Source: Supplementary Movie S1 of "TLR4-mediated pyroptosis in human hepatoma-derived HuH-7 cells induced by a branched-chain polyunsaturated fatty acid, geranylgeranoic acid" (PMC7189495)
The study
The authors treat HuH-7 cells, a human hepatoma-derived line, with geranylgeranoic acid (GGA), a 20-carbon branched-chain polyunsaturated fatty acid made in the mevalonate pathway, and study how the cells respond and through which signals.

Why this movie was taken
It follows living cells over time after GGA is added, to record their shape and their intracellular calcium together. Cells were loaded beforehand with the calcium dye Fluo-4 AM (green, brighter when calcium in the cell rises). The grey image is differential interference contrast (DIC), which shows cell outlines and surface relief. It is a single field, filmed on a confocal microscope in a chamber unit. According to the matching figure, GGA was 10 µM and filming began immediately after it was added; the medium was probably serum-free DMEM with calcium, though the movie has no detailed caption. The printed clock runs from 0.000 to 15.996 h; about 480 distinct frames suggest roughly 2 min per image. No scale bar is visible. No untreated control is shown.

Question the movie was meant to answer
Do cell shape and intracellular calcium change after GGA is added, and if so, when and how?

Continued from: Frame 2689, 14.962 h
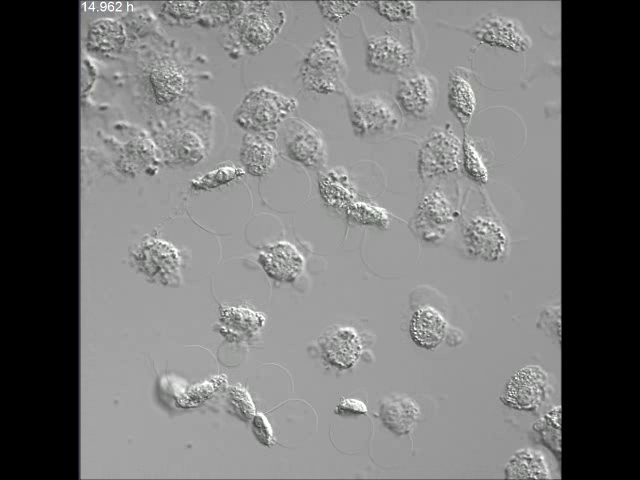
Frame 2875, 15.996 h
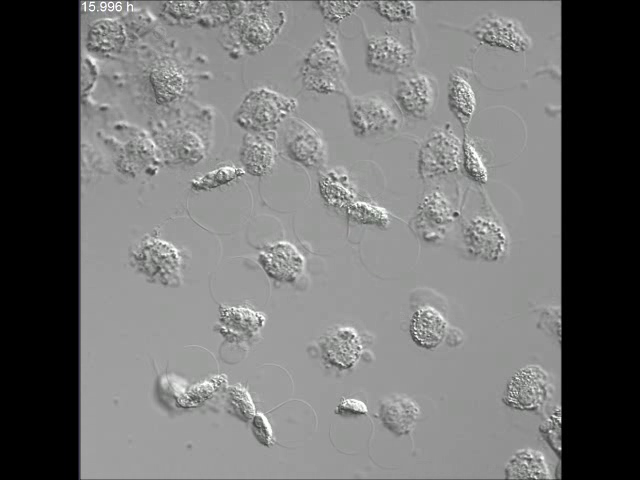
Almost all the cells remain inert corpses through the end of the movie. Their granular bodies keep the same shape and internal pattern, Fluo-4 stays dark, and no cell respreads. The ghost balloons persist with only slight drift and fading, as expected of leaky envelopes with little osmotic drive left.

The lower-right margin is still changing slowly. The cell that compacted earlier draws in a little further, and faint, thin outlines become visible beside it by 16 h. If these are new blebs, this cell may be dying late rather than just peeling up, as I favoured before, but it lies partly outside the field. Its neighbour also pulls in its lower fringe slightly, probably through failing adhesions.

Across the movie, retraction and blebbing generally precede the sustained calcium rise, followed by abrupt dye loss. This favours lytic death, but without an untreated control or a pathway marker, neither GGA's role nor pyroptosis is proven.

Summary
HuH-7 cells stay spread while actin, adhesions and ion pumps balance tension and water against a calcium gradient. In this field, that balance fails in stages. Fluo-4 jumps sheet-wide between 0.22 and 0.25 h and fades by about 1 h while most cells stay flat, but the jump comes as focus returns and extracellular specks change at least as much, so calcium need not have moved. Lamellae retract slowly from about 2.2 h and clearly from 2.6 h, and cells in the lower half of the sheet bleb by about 3.2 h, probably because the cortex detaches from the membrane. The collapse then spreads to the rim and inward. From about 4 h, cells that have usually already blebbed raise Fluo-4 over tens of minutes or longer, each on its own schedule, through ER release, calcium entry or failing pumps. Most then lose the dye, often within minutes: the first at about 4.5 h, most between 5.4 and 9.1 h, and the last at about 10.6 h. Many blebs balloon around this time, as expected from water entry and leakage. Granular corpses and thin ghost balloons persist to 16 h, with a few balloons slowly deflating and slow changes continuing in cells at the lower right margin.

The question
Partly. Shape and Fluo-4 signal clearly change after GGA addition. Cells are flat and dim at 0 h, blebbed with modest signal at 4.554 h, at mixed bright and emptied stages at 6.539 h, and dark remnants at 11.125 and 15.996 h. Whether calcium rises in the first half hour cannot be decided, because a refocus explains that step. The later sustained rise generally follows blebbing and precedes dye loss, so it is unlikely to start the shape change. Darkness after leakage does not mean low calcium. Single-wavelength Fluo-4 cannot give concentrations, and without an untreated control or a death-pathway marker, the movie alone establishes neither GGA's causal role nor pyroptosis. Marker work reviewed elsewhere reports caspase-4 activation and gasdermin D at the membrane in GGA-treated HuH-7 cells by about 3 h (PMC10320608), which would fit this timing.

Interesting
First, ghost balloons outlast dye loss by hours, and one kept expanding after its dye left. Small pores or tears may pass ions and dye while trapping proteins that draw in water. I am moderately confident; sized dextrans, osmoprotectants, LDH release and gasdermin cleavage or knockout would test this.

Second, collapse becomes clear one row in from the lower free edge, then spreads to the rim and inward, yet touching cells lose dye at different times. Local differences in adhesion, tension or GGA uptake may set when each cell gives way, with each then failing independently. The pattern is clear in this one field, its cause a guess; replicate fields, wound edges, varied density and labelled GGA would help.

Third, some blebs brighten while the cell body stays dim, notably in the upper-right cell at about 5.9 h, and the right-margin cell's signal fills a compartment that grew from a small bead. Local calcium entry through stretched membrane is possible, but so is dye distribution or organelle exclusion. My confidence is low; a ratiometric or membrane-tethered sensor, calcium-free medium and mechanosensitive-channel blockers would distinguish these.

